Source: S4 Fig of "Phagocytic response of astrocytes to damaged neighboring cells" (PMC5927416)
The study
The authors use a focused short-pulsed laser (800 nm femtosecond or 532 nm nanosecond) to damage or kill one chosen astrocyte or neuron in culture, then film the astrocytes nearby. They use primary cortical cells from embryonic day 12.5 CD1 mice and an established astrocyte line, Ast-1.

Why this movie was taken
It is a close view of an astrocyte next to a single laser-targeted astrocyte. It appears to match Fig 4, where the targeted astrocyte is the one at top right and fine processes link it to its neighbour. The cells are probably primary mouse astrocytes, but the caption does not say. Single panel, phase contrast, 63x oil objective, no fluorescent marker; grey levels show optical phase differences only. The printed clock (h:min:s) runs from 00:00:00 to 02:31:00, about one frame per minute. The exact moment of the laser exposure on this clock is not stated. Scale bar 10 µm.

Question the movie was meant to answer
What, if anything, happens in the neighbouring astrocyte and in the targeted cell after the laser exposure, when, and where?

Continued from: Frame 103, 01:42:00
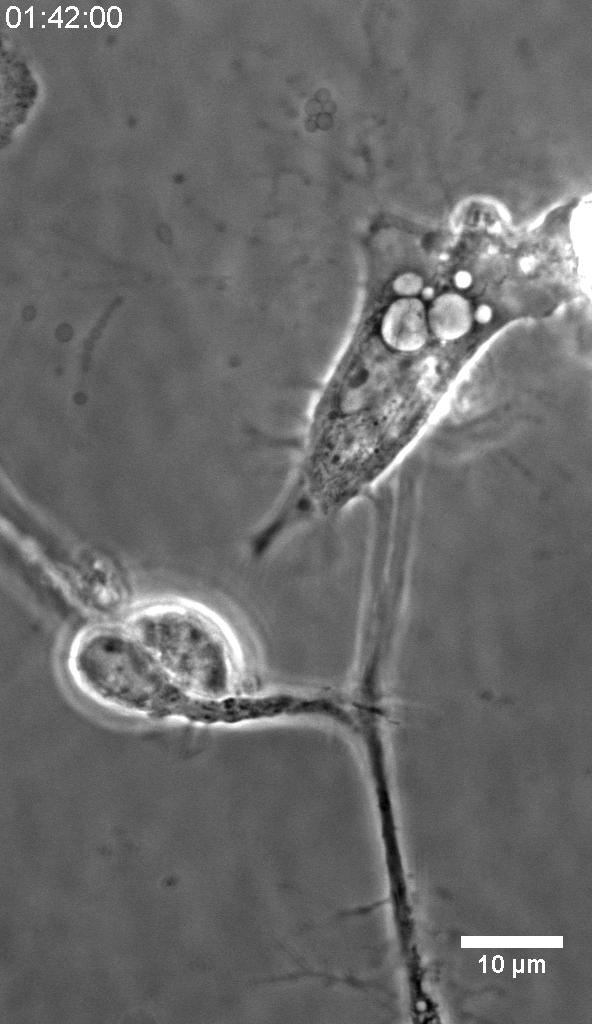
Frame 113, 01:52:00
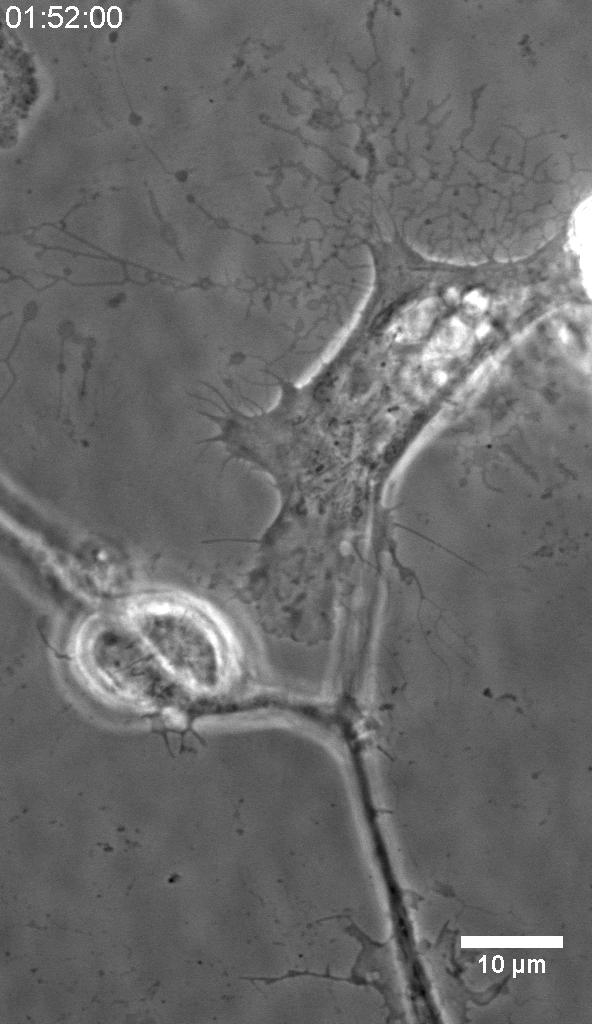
The neighbour reverses its polarity: the squeezed rear becomes a protruding edge while the front withdraws from the corpse's ground. Spiked lobes widen the outer flank by 43 minutes past the hour, though the drop in focus helps reveal them. A very thin sheet then pushes past the tail, ending about 8 µm beyond the old tip, and granular cytoplasm fills it by 52. It probably began as an actin-driven lamella. The stalk was therefore not committed to detachment.

At the front, the dome spreads, then contracts to a ring around bright globules beside the vacuoles and is gone by 49. The margin pulls in to a taut concave arc, leaving a narrow neck running to the field's edge. Most of the corpse's bright granular remains, prominent at 43, fade between 45 and 52, and no corpse body remains in view, only branched residue on bare ground. The neighbour could have taken it in, displaced it out of the field or dispersed it. The large vacuoles become oval and crowded.

The rounded newcomer also stops showing outside the flank by 47 minutes, while a bright granular mass appears within the cell outline there, so it has probably moved onto or into the neighbour.

The tether holds, its junction moving 1–2 µm toward the third cell's body.

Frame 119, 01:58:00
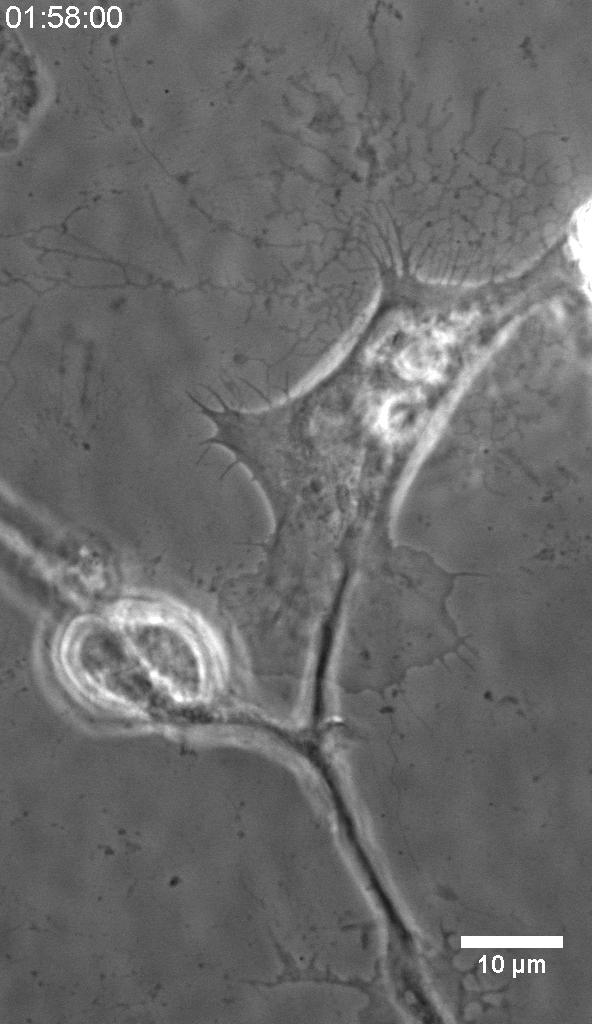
The neighbour commits to its reversed polarity, building a broad front around the tether. A second thin lamella emerges on the tether's other flank at 54 minutes past the hour and grows fastest after 56, reaching about 8–10 µm sideways, with short spikes. The earlier rear sheet also creeps several micrometres toward the third cell. Together they make a fan roughly 20 µm wide, probably driven by branched actin. The opposite corner withdraws 2–3 µm, leaving splayed retraction fibres between smooth, taut arcs.

The newcomer's probable remains show again at the inner flank from 53 minutes, as a bright body straddling the margin with faint halo rings outside. By 57–58 the rings are gone and a bright, lobed mass lies wholly within the cell outline, rearward of the vacuole cluster. Engulfment is likely, but phase contrast cannot separate a body inside the cell from one lying over or under it.

The tether changes from paired pale lines to one dark strand at 56, while the substrate remains sharp. It may have dropped toward the sheet or thickened. Its junction and the third cell's body shift 1–2 µm together, suggesting rebalanced tension.

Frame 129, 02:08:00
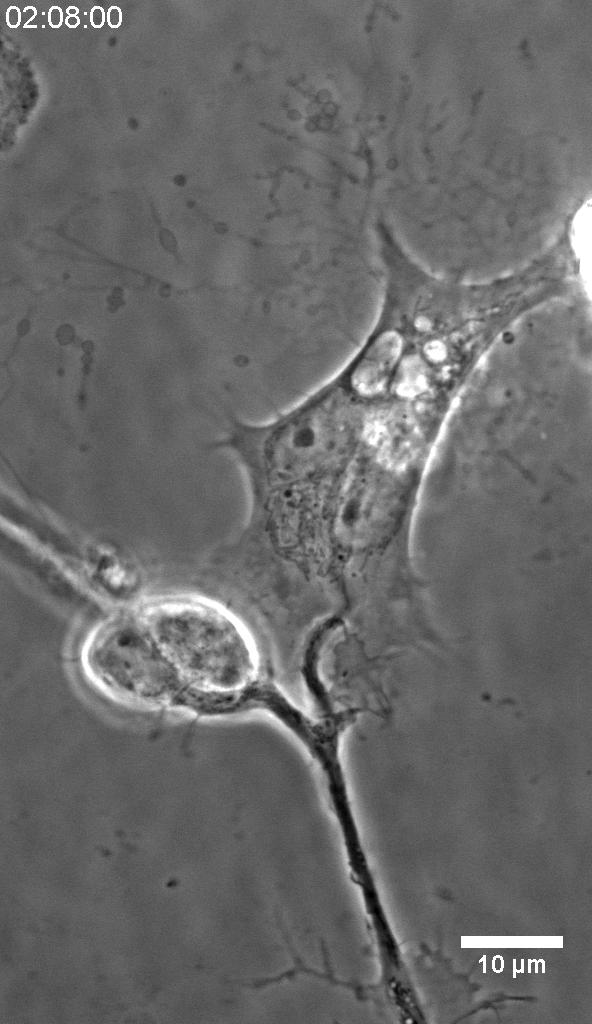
The link between the neighbour and the third cell goes slack and is remodelled. The tether's thick part recedes about 5 µm from the neighbour, leaving a thin connecting thread, and by 02:08 it bends into a hook. Buckling suggests lost tension, probably because the rear adhesion is weakening. Its texture is continuous with the third cell's process, so much of what I called the tether is probably that cell's side arm. At their junction, spikes visible from 02:00 give way to a small ruffled sheet, apparently the third cell's own protrusion. That cell's body moves about 3 µm toward the junction while the intervening process thickens, consistent with shortening or flow of cytoplasm.

The neighbour fails to consolidate its reversed front: the newer lobe shrinks into spikes, and the opposite corner retracts 2–3 µm. A higher focal plane hides thin sheets and so exaggerates the loss. It also reveals nucleolus-like bodies in two rounded areas, and separate large vacuoles beside a rounded granular mass about 5–6 µm across, the likely newcomer, now smaller than on arrival and moving with the cytoplasm. The neck over the corpse's former ground persists.

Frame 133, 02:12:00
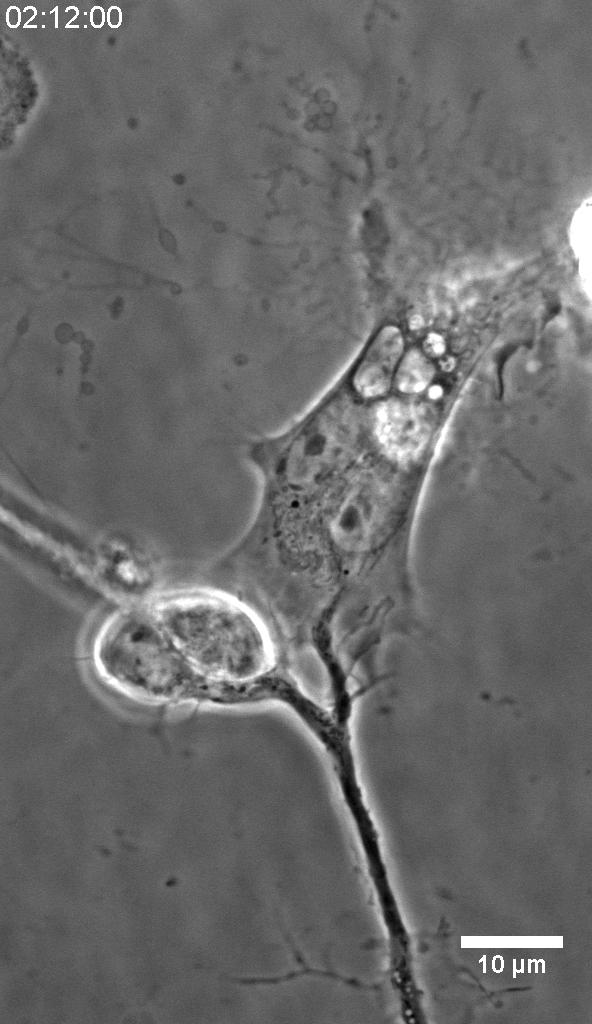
The neighbour switches its protrusive drive back to the end over the corpse's former ground, and it does so abruptly. Its front corner thins at 02:09, then a lobe about 7 µm wide and 10 µm long erupts by 02:10, with a dark, folded edge. The lobe folds back within the next minute, leaving only a dim remnant. By 02:12 an out-of-focus bright veil fills the formerly taut arc where the corpse lay, and curled folds line the opposite flank. These are probably dorsal actin ruffles rising as tension there relaxes. No new large vacuole forms. The rear-facing side corner meanwhile pulls in about 2 µm.

The third cell's side arm loses its hook and straightens by 02:11–02:12, as if tension returned or it re-extended, while its small sheet folds up. Its body moves 1–2 µm closer. That body shows two rounded profiles with a bright boundary, so it could be two apposed cells.

Two oval outlines, each with a nucleolus-like body, sharpen in the neighbour. At the start it showed one broad outline holding several nucleoli, so these could be two overlapping nuclei or one folded or lobed nucleus.

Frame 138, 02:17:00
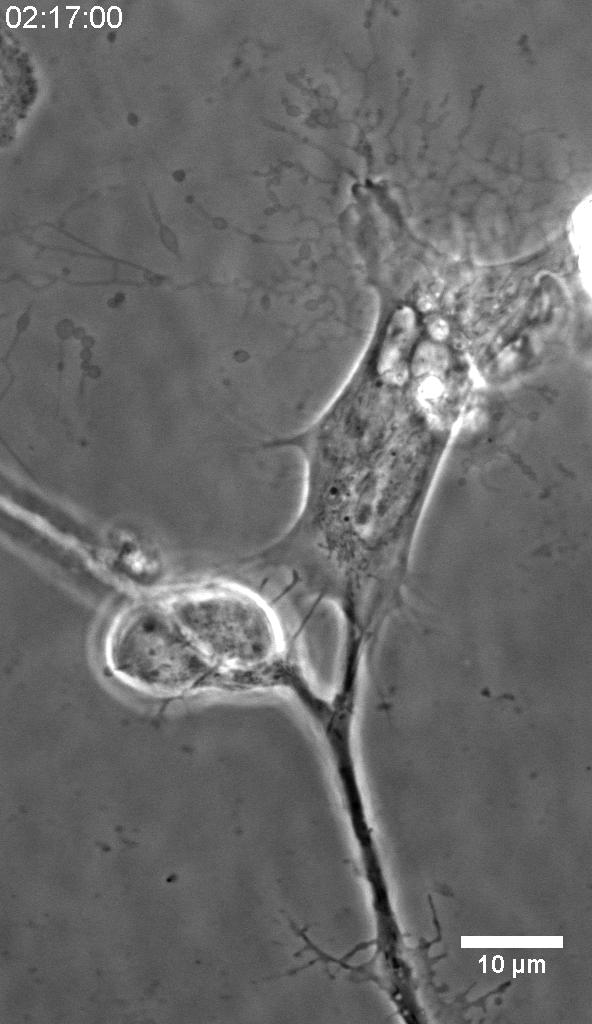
The neighbour rebuilds its front over the corpse's former ground with two protrusions while squeezing its body narrower. A rounded lobe, roughly 8 by 12 µm, appears on one flank by 02:14–02:15, then collapses into folds by 02:17. At the opposite corner, the dim remnant of the earlier lobe is replaced by a dark fold at 02:15 and then a thin sheet about 11 µm long. Branched actin probably drives both, although contractile pressure could have helped inflate the rounded lobe.

The rear side corner pulls in 4–5 µm, leaving a retraction fibre, and the cytoplasm develops streaks along the cell axis, as expected under actomyosin tension.

A phase-bright globule beside the vacuoles roughly doubles in width by 02:15 as the adjoining granular mass, the likely newcomer, shrinks; by 02:17 they form one granular body. Break-up of that mass with fusion or transfer of its contents is possible, though overlap is not excluded.

The third cell's side arm draws into a straight, thin strand as its small sheet disappears, supporting renewed tension. New thin struts bridge the junction, and the cell's distal side branches progressively shorten.

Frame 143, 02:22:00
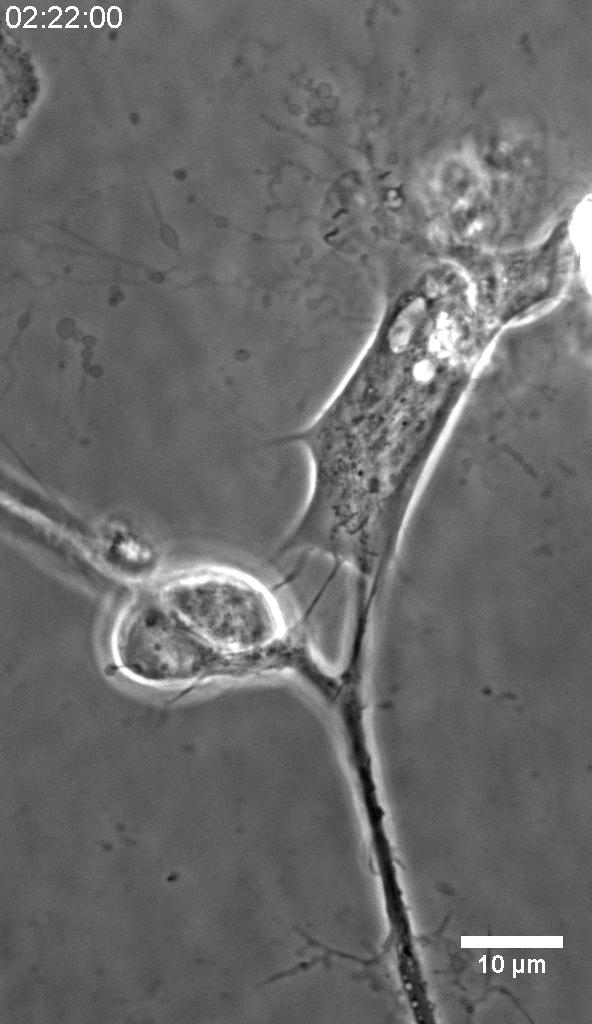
The neighbour is still trying to protrude over the corpse's former ground, but its sheets do not hold, and its contraction now pulls the third cell along. The flank lobe re-expands into a rounded sheet with concentric folds at 02:18–02:19, flattens to a thin lens by 02:20–02:21 and is absorbed into a taut edge by 02:22. The opposite corner's sheet curls into dark folds and then breaks into fragments. From 02:20 a raised veil rises in the front's concave arc, probably a dorsal ruffle or bleb above the attachment plane.

The rear side corner and its spikes disappear by 02:21, leaving a smooth, concave flank. The junction with the third cell shifts 3–4 µm toward the neighbour and that cell's body about 1 µm, while its main process straightens and substrate marks stay put. This favours traction by the neighbour, although shortening of the process could contribute.

The granular mass with the bright globule is briefly one rounded, rimmed body about 6 µm wide at 02:18–02:19, then becomes an irregular cluster at 02:20, with a separate globule on its rearward side that persists. This suggests fragmentation of the mass rather than simple fusion.

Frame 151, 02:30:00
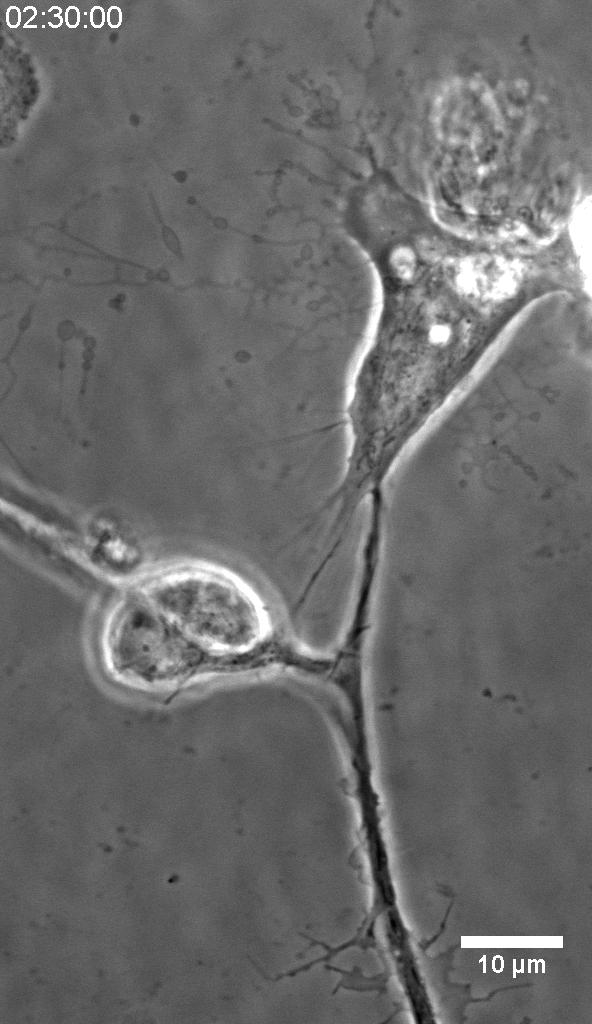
The neighbour turns its contraction into net movement again, drawing its rear forward while its front widens over the corpse's former ground. The rear moves up about 8 µm, slowly at first and fastest after 02:27, and the body becomes a wedge with a narrow, spiked tail and splayed retraction fibres. Actomyosin tension is probably breaking rear adhesions while the front holds.

At the front, a tall fold seen at 02:23 collapses by 02:25. From 02:27–02:29 a thin, smooth lamella spreads in the outer corner, though lower focus helps reveal it. The ruffled dome beside it keeps reshaping.

The vacuoles, the granular mass and the persistent globule travel forward with the cytoplasm. The elongated vacuole rounds up, as if compression had eased.

The tether lengthens into a straight, thin strand, and its junction shifts about 2 µm toward the neighbour while the third cell's body moves about 1 µm the other way. This favours traction by the neighbour over the third cell approaching. The third cell's distal branches look fuller, partly through focus.

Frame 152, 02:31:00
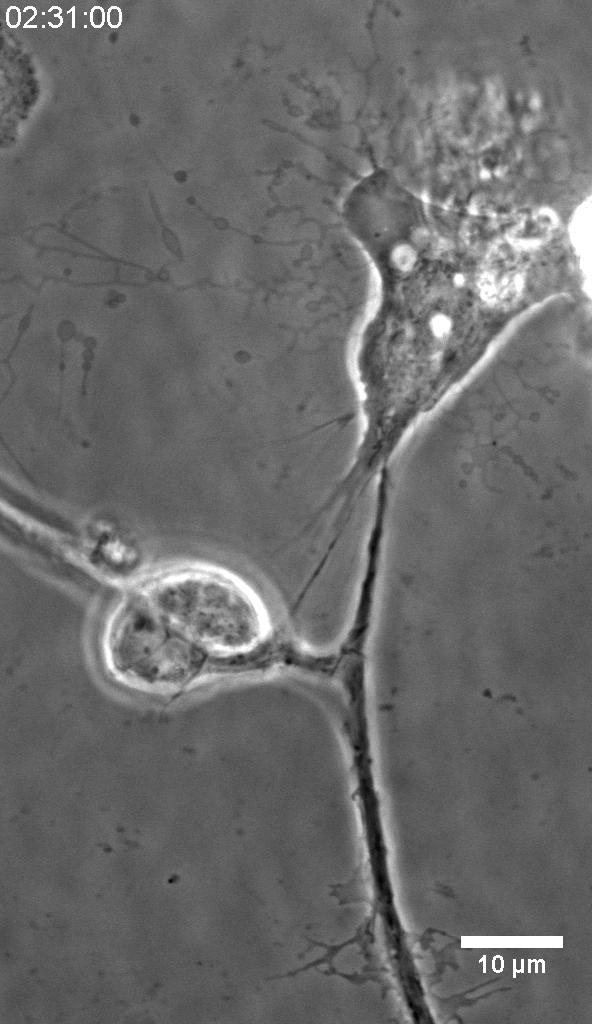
The neighbour is still hauling its rear toward the corpse's former ground when the movie ends. The point where the tether meets its tail moves about 2 µm forward in this last minute, matching the recent fast pace. The tether's far junction and the third cell's body hardly move, so the link lengthens while the third cell stays put. Actomyosin contraction is probably peeling away rear adhesions, and the splayed fibres mark the anchors that remain.

At the front, the corner lamella persists as a smooth, rimmed sheet, suggesting firmer attachment than the earlier short-lived lobes. The ruffled dome loses its bright, curved base and a curled fold lies nearby, but a lower focal plane contributes to this, so collapse is not certain.

The persistent globule moves forward nearly 1 µm with the cytoplasm. A smaller one now stands apart from the granular mass, through budding or the focus change. Uptake remains very likely, but neither the cargo nor its digestion has been shown.

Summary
A migrating astrocyte pushes forward with actin-rich lamellae, grips through adhesions and probably pulls up its rear by actomyosin contraction. Here two cells, probably astrocytes, begin intact (00:00). The target collapses between 00:03 and 00:04 in a necrosis-like death, and its fibres later bead. The neighbour, already creeping forward at about 0.3 µm per minute, continues at about the same pace to 00:19, stalls, then advances again (00:32–00:46). It next moves bodily, its rear coming forward about 13 µm and then 16 µm (00:52–01:06). At the contact, folds form a curved pocket (00:56) that tightens into a ring. Phase-lucent vacuoles appear behind it and fuse (01:01–01:02, again 01:25–01:27), as macropinosomes or phagosomes do. A sheet and ruffles work over the corpse, whose round outline is lost by 01:32; bright globules travel inward (to 01:42), and no corpse body remains in view by 01:52. A rounded cell or fragment that lodged on the neighbour at 00:24 also disappears from its flank and shows within its outline (01:47–01:58). The neighbour briefly reverses polarity (01:42–01:58), then drives back with unstable lobes (02:10–02:22). It finishes by hauling its rear forward, its large vacuoles visibly fewer and smaller (02:31).

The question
The movie answers this partly. It clearly shows the target dying by 00:04 and the neighbour extending toward it, reaching the corpse and travelling to it (00:19, 00:46, 01:06). It also shows vacuoles forming just behind the contact and fusing (01:01–01:27) and globules moving inward, so uptake is very likely, of corpse material, fluid or both. It does not show cargo sealing in, its identity or its digestion. The corpse's disappearance could reflect engulfment, displacement out of the field or its own decay. It does not show that injury started the advance: the front was already moving before the collapse and did not speed up then. With one pair of cells, three minutes of pre-damage record, no undamaged control and an unstated laser time, the cue stays unknown. Contact through a fibre may not be required, because in a companion movie of an isolated astrocyte with no membrane connection the cell also reaches its target.

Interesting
1. Fluid-rich vacuoles. The compartments reach about 5 µm, look mostly clear and fuse, so macropinocytosis may accompany or outweigh phagocytosis. Fusion is fairly sure; the route is not. In other cultures, astrocytes hold dead cells in fluid-filled, macropinosome-like vacuoles and store rather than degrade them (PMC3312890). Label the target's cytoplasm and membrane beforehand, add fluorescent dextran and a pH-sensitive dye, and block macropinocytosis with EIPA.

2. A second meal? The newcomer sheds or lies beside bright globules, rides along the flank and ends as a shrinking granular mass within the neighbour's outline (01:47–02:20). It is probably engulfed, but it could lie above or below the cell. The polarity reversal occurs as it moves in and the corpse is lost, so competition between targets is one guess. Use z-stacks with a membrane dye and repeat without floating debris.

3. Mechanical link to the third cell. Their thin tether slackens and hooks at 02:08, straightens by 02:12, and its junction moves toward the neighbour by 02:22–02:30. Traction is likely, though shortening by the third cell could contribute. Cut the tether by laser and measure recoil, use traction-force microscopy, and stain for neuronal and glial markers.

